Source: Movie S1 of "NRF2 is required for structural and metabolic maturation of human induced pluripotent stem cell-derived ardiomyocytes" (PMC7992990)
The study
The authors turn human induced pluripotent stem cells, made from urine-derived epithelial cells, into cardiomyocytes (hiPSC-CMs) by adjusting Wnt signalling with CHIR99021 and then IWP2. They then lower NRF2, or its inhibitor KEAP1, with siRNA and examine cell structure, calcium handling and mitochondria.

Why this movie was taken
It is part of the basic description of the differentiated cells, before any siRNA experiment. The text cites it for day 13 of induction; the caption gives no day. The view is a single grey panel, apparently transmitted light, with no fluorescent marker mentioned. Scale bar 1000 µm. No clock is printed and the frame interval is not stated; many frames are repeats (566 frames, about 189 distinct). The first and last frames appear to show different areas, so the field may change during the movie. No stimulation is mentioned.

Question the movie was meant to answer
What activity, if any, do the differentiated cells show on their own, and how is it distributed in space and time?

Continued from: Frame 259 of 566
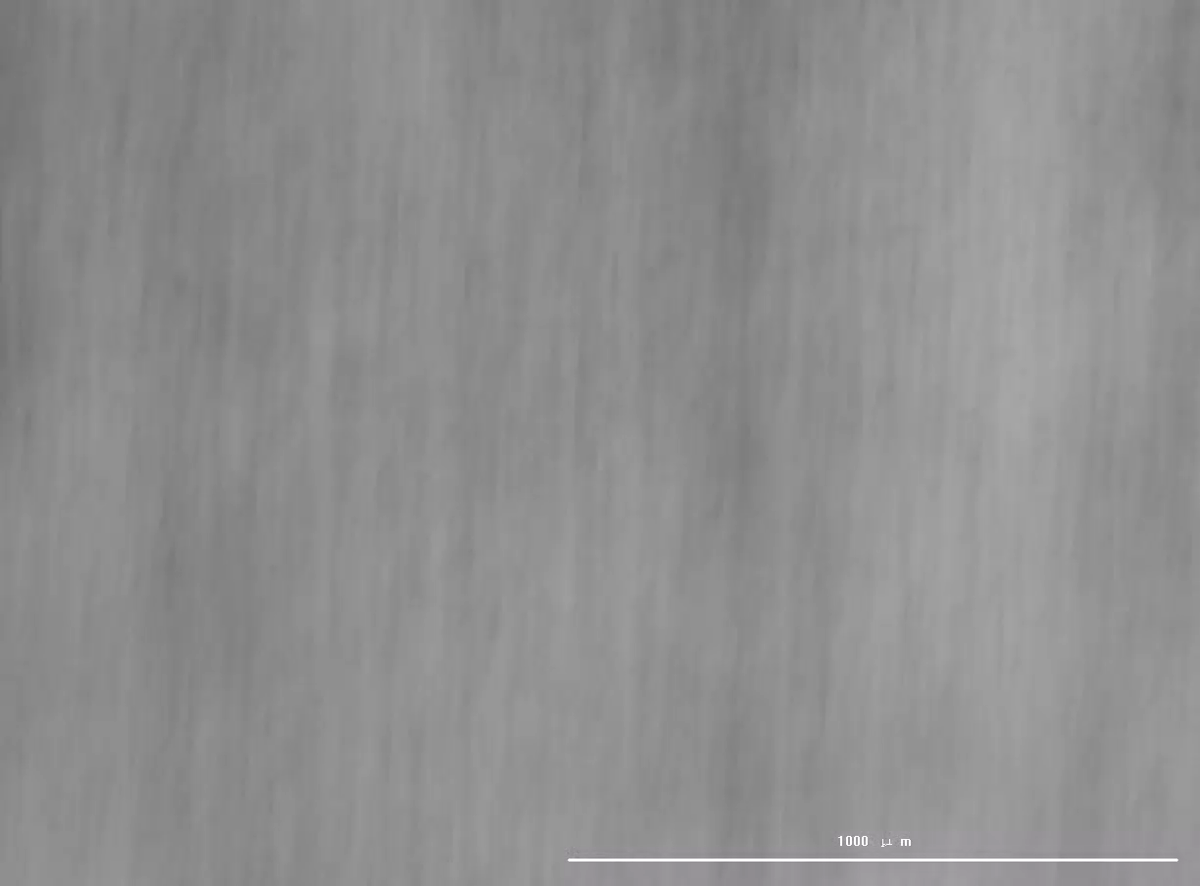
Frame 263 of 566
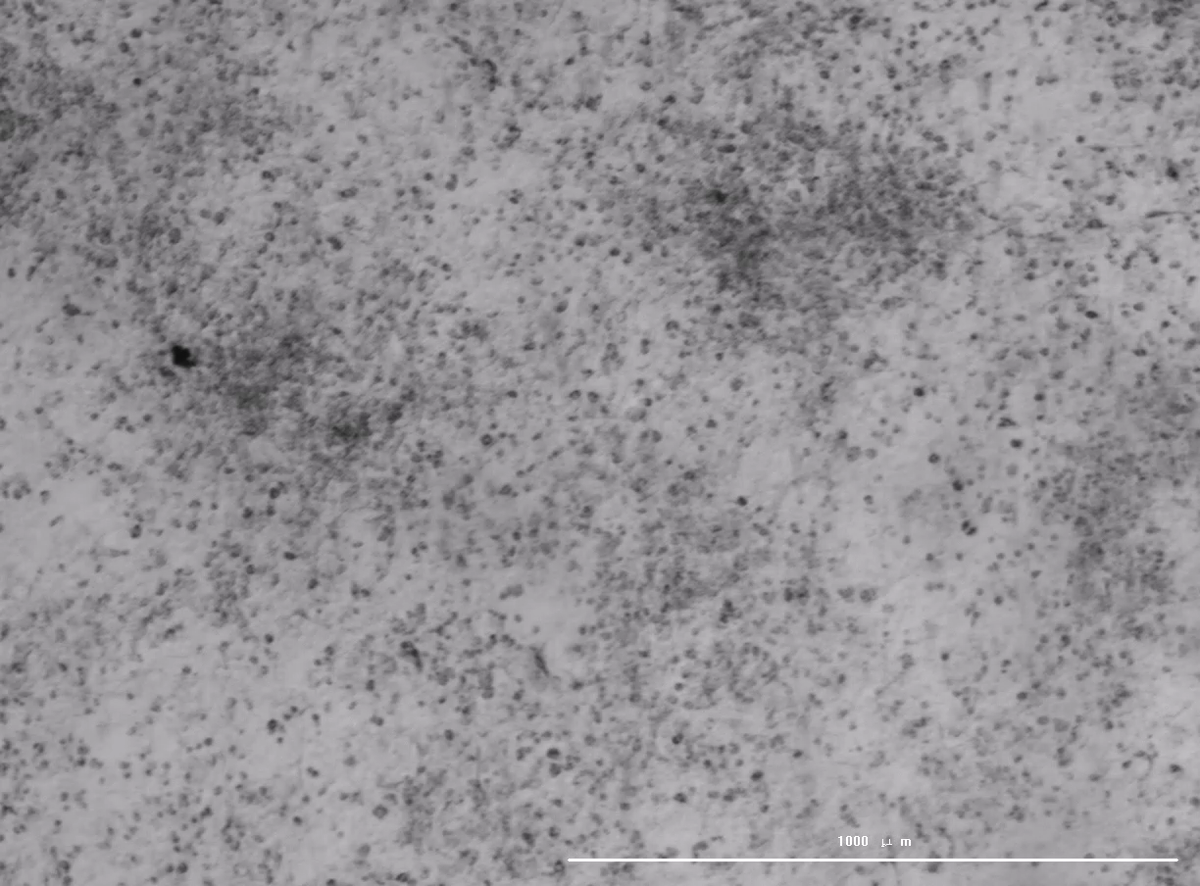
The culture now offers a third area, where dense tissue forms diffuse patches roughly 300–600 µm across that grade into thinner zones, without the broad continuous ridges of the first region. This is a change of place, not of organisation: the smear gives way to settled cells at once, far too fast for tissue to rearrange. Probably local differences in seeding, survival and growth made the cover this patchy, and round cells again lie over dense and thin areas alike.

The tissue shows no displacement yet, but these first views repeat one image, so they cannot show that it is quiescent. Cells look soft over the whole field, in dense and sparse cover alike, so this is more likely residual stage motion or focus than local contraction, and slightly drawn-out outlines should not be taken for elongated cardiomyocytes. If this area beats, the thinner tissue between patches would show whether they are mechanically joined.

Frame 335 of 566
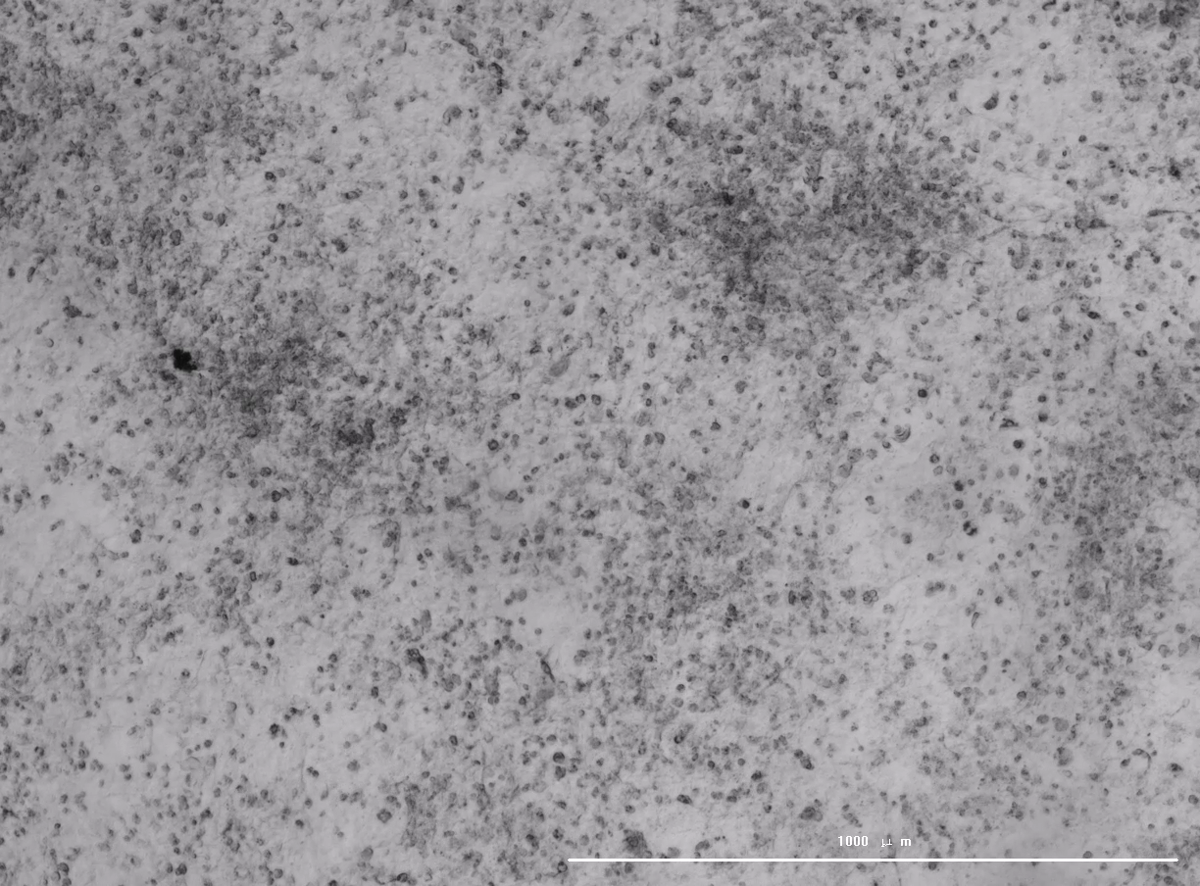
The third area also beats on its own, so activity has now been seen in all three places viewed, and each time at nearly the same interval, about 16–18 frames. Four beats pass; cells move 4–18 µm and return with the same neighbours. Shortening starts around the dense patch at the near margin and its surrounding cover, passes through the thinner tissue to the other dense patch, and ends in the sparse far corner about 6 frames later, in the same order each time. Uneven, repeating movement in this order cannot be stage drift.

The denser cover shortens more, about 3% in area against 2% in the thinnest, and sparse cells on the far side move only about 5 µm. Denser patches therefore probably hold more muscle here. The thin tissue between them shortens in its turn, after one patch and before the other, so it probably conducts as well as transmitting force, though the electrical signal itself is not visible.

At the end the first patch is already relaxed while the far corner is still shortened. Seconds per beat and the pacemaker site remain unknown.

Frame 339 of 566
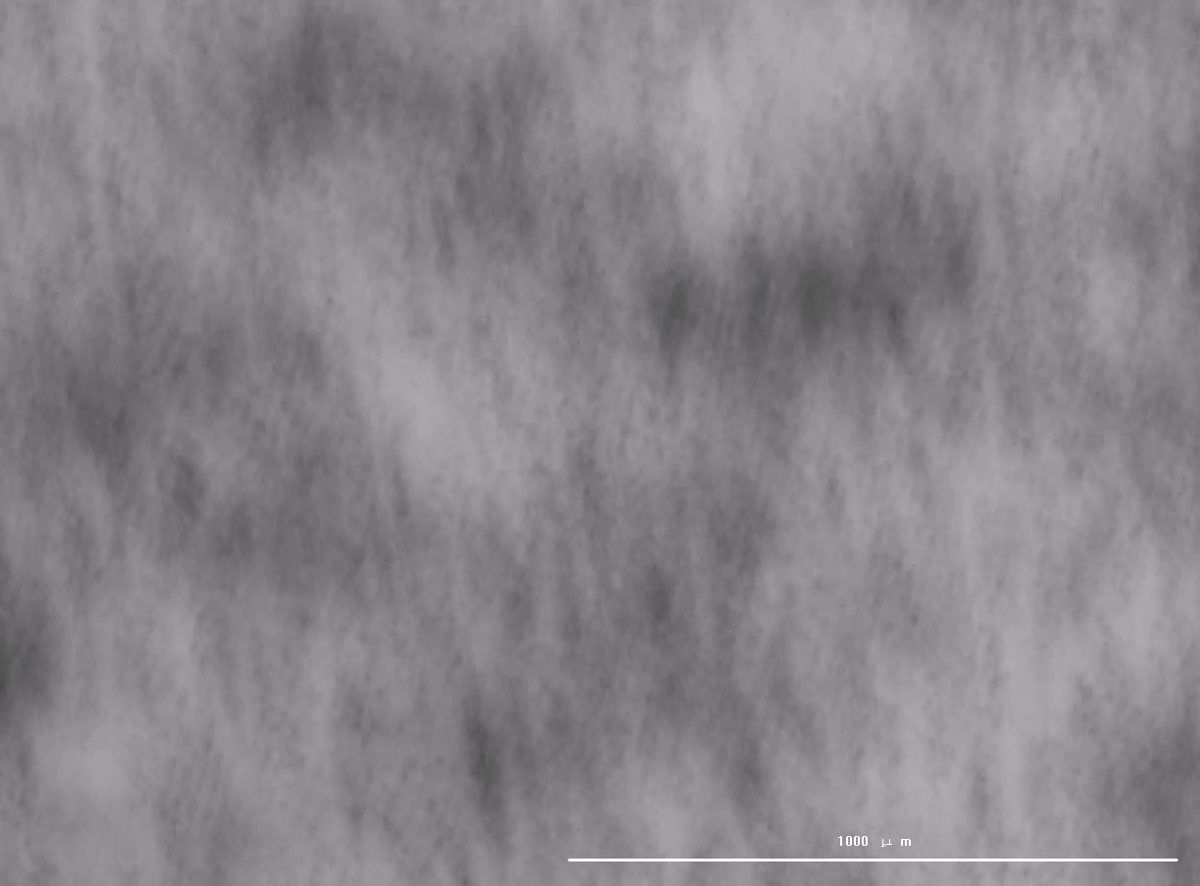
The culture shows no readable biological change here: all cells lose their outlines at once, most likely because the dish is being moved a third time. Neither a beat nor detachment explains a smear that affects dense and sparse tissue alike, and the streaks again say nothing about muscle alignment. The smear's dark bands and pale gap no longer match the third area; they match the dense ridges and gap of the second, so the dish is probably being brought back to tissue already seen.

The move cuts the third record short with the first-beating patch relaxed and only the far corner still shortened, which is where the last wave had got to. Four regular beats were recorded there, so repetition is as clear as in the second area. The brief stillness beforehand is a repeated image and should not be read as a pause.

Activity in three areas, with the same interval in each, suggests one rhythm spreading through connected tissue, although sequential views cannot prove that the areas are electrically coupled.

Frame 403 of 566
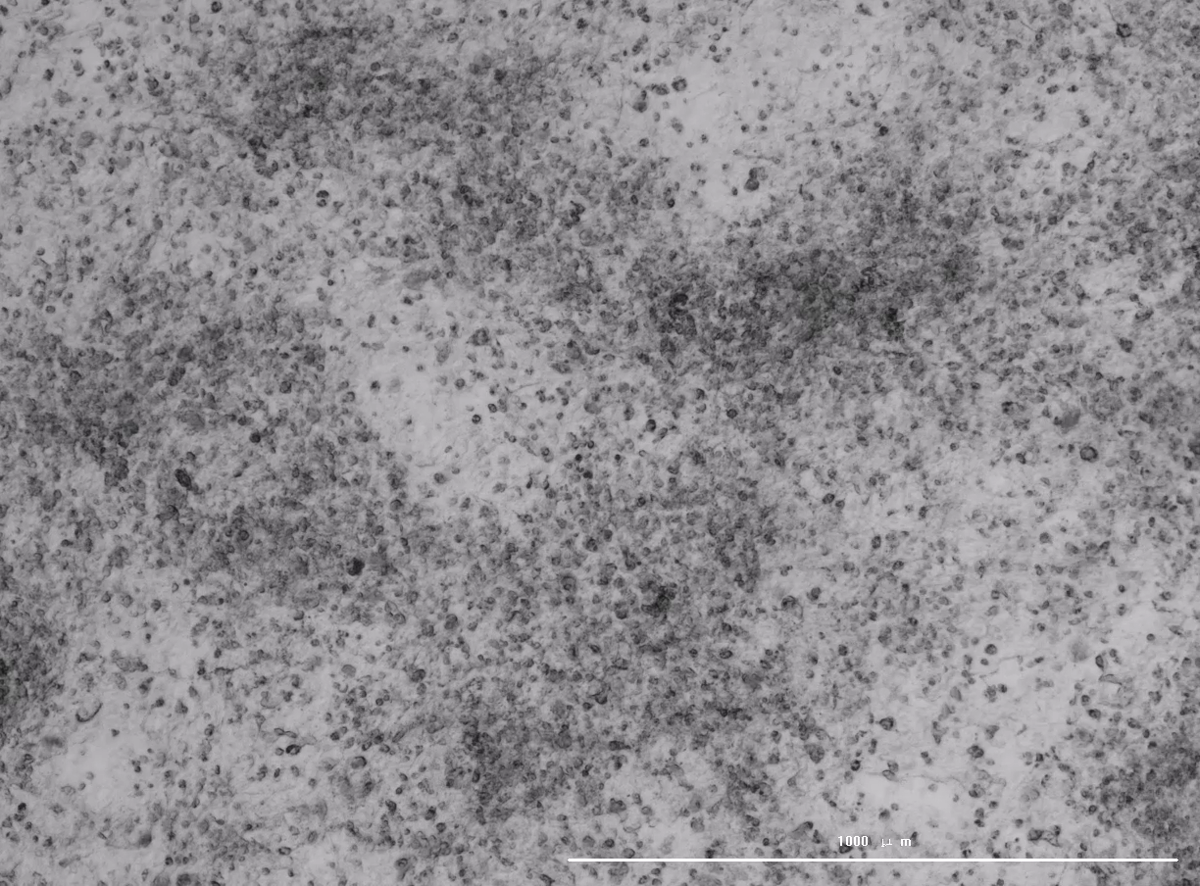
The second area is back in view and beats just as before. The same ridges, pale gap and recognisable cells lie within about 5 µm of their earlier places, so this is a return visit and not a new region. Three to four beats pass at the same interval of about 17 frames, with excursions of 9–21 µm. Shortening again starts at the margin on one side of the gap and reaches the opposite margin about 5 frames later, so the route of the wave is a stable property of this tissue, probably set by where its pacemaker or conduction path lies.

The rhythm also seems to have kept time during the absence: from the last beat seen here to the first full beat now is about 117 frames, or seven ordinary intervals. If recording was continuous, moving the dish did not reset it.

Tissue on both sides of the gap is first drawn toward the early side, then recoils as shortening moves on. Rest positions are nearly identical after each beat, as expected when calcium is cleared and crossbridges release. Seconds per beat remain unknown.

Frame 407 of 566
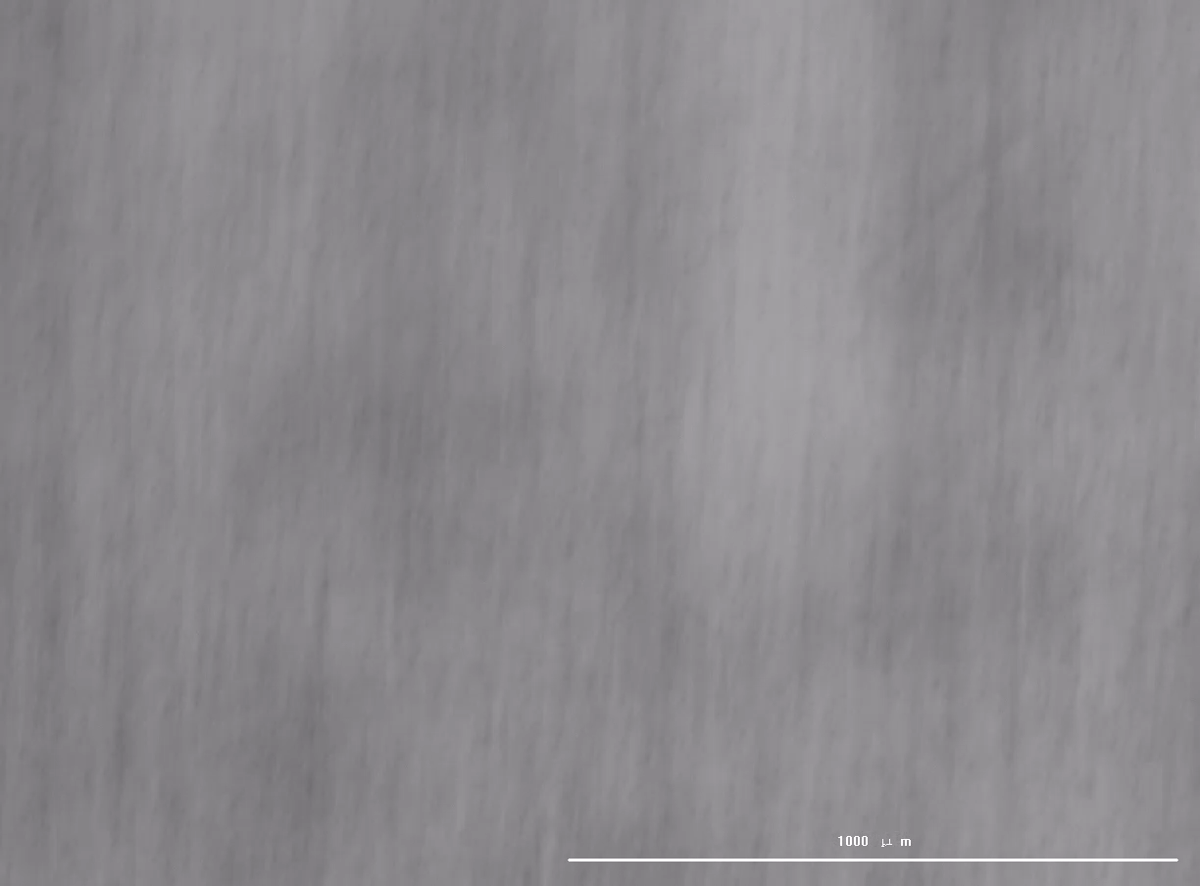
The culture shows no readable biological change here: every cell of the second area, seen for the second time, loses its outline between one view and the next, most likely because the dish is being moved again. The beats there drew tissue mainly sideways by about 10–20 µm, whereas this smear runs nearly at right angles to that pull and erases dense and sparse tissue alike. Neither contraction nor detachment fits. The pale and dark bands do not match this area's gap and patches, so they probably already belong to tissue along the way or to a new area, and they reveal nothing about muscle alignment.

The return visit closes with the tissue relaxed between beats, after three to four regular waves that repeated the interval and the direction of the first visit. One source therefore probably drives both sides of the gap, with the side nearer to it contracting first, but whether that source is a pacemaker or a circulating wave is open.

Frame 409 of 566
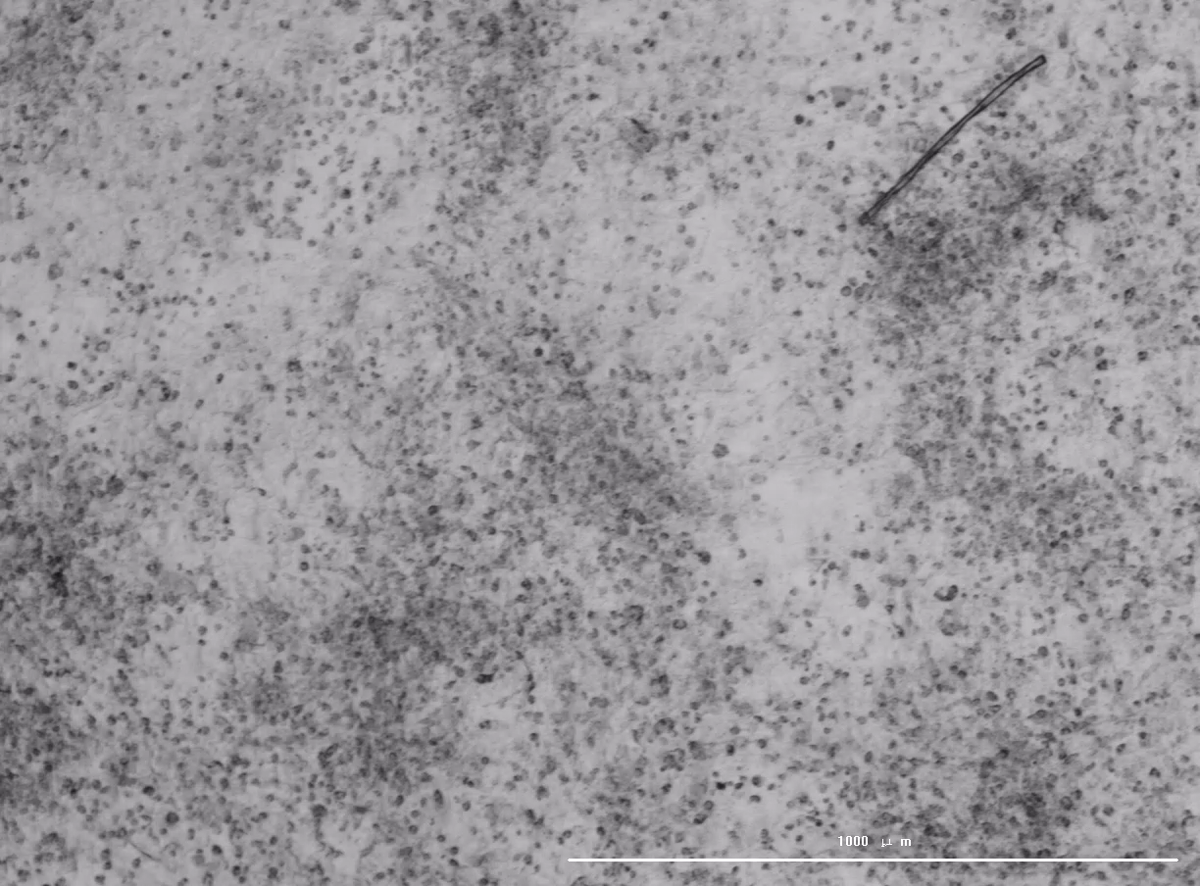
The culture now offers a fourth area, and nothing in this interval shows whether it beats: its cells come into view as the dish settles, and one settled view cannot reveal displacement. Many still look soft or slightly drawn out sideways, across the whole field, which fits residual stage motion better than cell shape. The pale zone and the dense tissue flanking it roughly match the broad bands of the preceding smear, so that smear probably already belonged to this area.

Here the tissue forms diffuse dense patches and an oblique band, each a few hundred micrometres across, which grade into thinner cover with no sharp ridge. Round cells about 20 µm wide again lie over both, so uneven growth and survival probably extend across much of the culture. The thin tissue between patches could carry force or current if it contains muscle or shared matrix.

The rod beside the upper dense patch, about 400 µm long, is far longer than any cardiomyocyte and is probably a stray fibre. If it lies on the sheet, it could be towed by beats without being contractile.

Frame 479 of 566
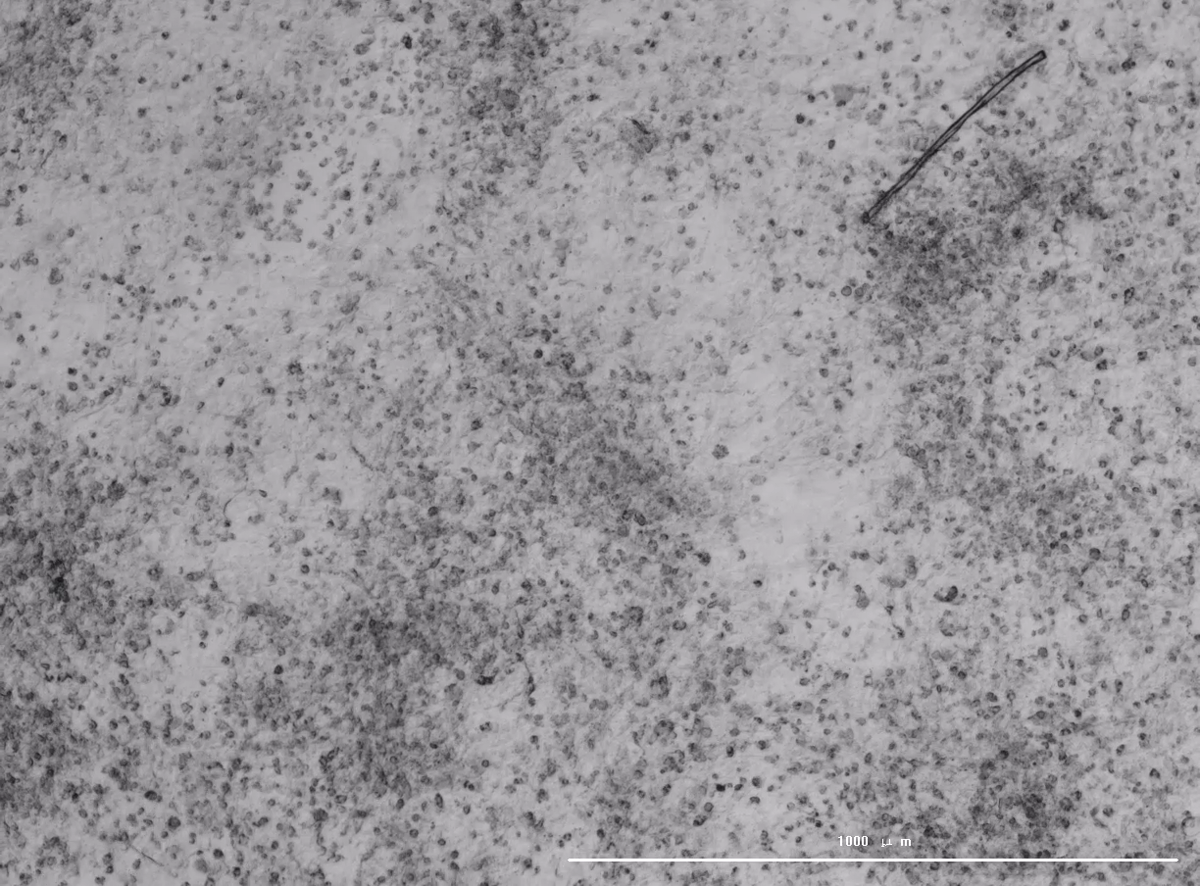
The fourth area beats on its own too, again about every 17 frames. The dense patch at the margin farthest from the stray fibre is drawn toward the neighbouring thin patch by up to about 20 µm and recoils, beat after beat, with the same neighbours, while the central tissue moves only about 6–7 µm, so stage drift is excluded. The tissue near the marginal patch shortens most, up to 4% in area, and the corner holding the fibre shortens about 5–6 frames later and more weakly, which suggests a wave crossing the field.

The fibre is a towed passenger: its outer end and the cells beside it jump together by about 10 µm toward the outer margin, while the end beside the dense patch moves only a few micrometres. This tow happens at about the same time as the marginal patch moves, before the corner itself shortens, so it probably comes from tissue contracting beyond the field.

The tow is not perfectly regular. It appears with three successive beats, is missing around frame 465 although the marginal patch contracts as usual, and is back at the end. Probably one wave failed or was delayed in the tissue beyond.

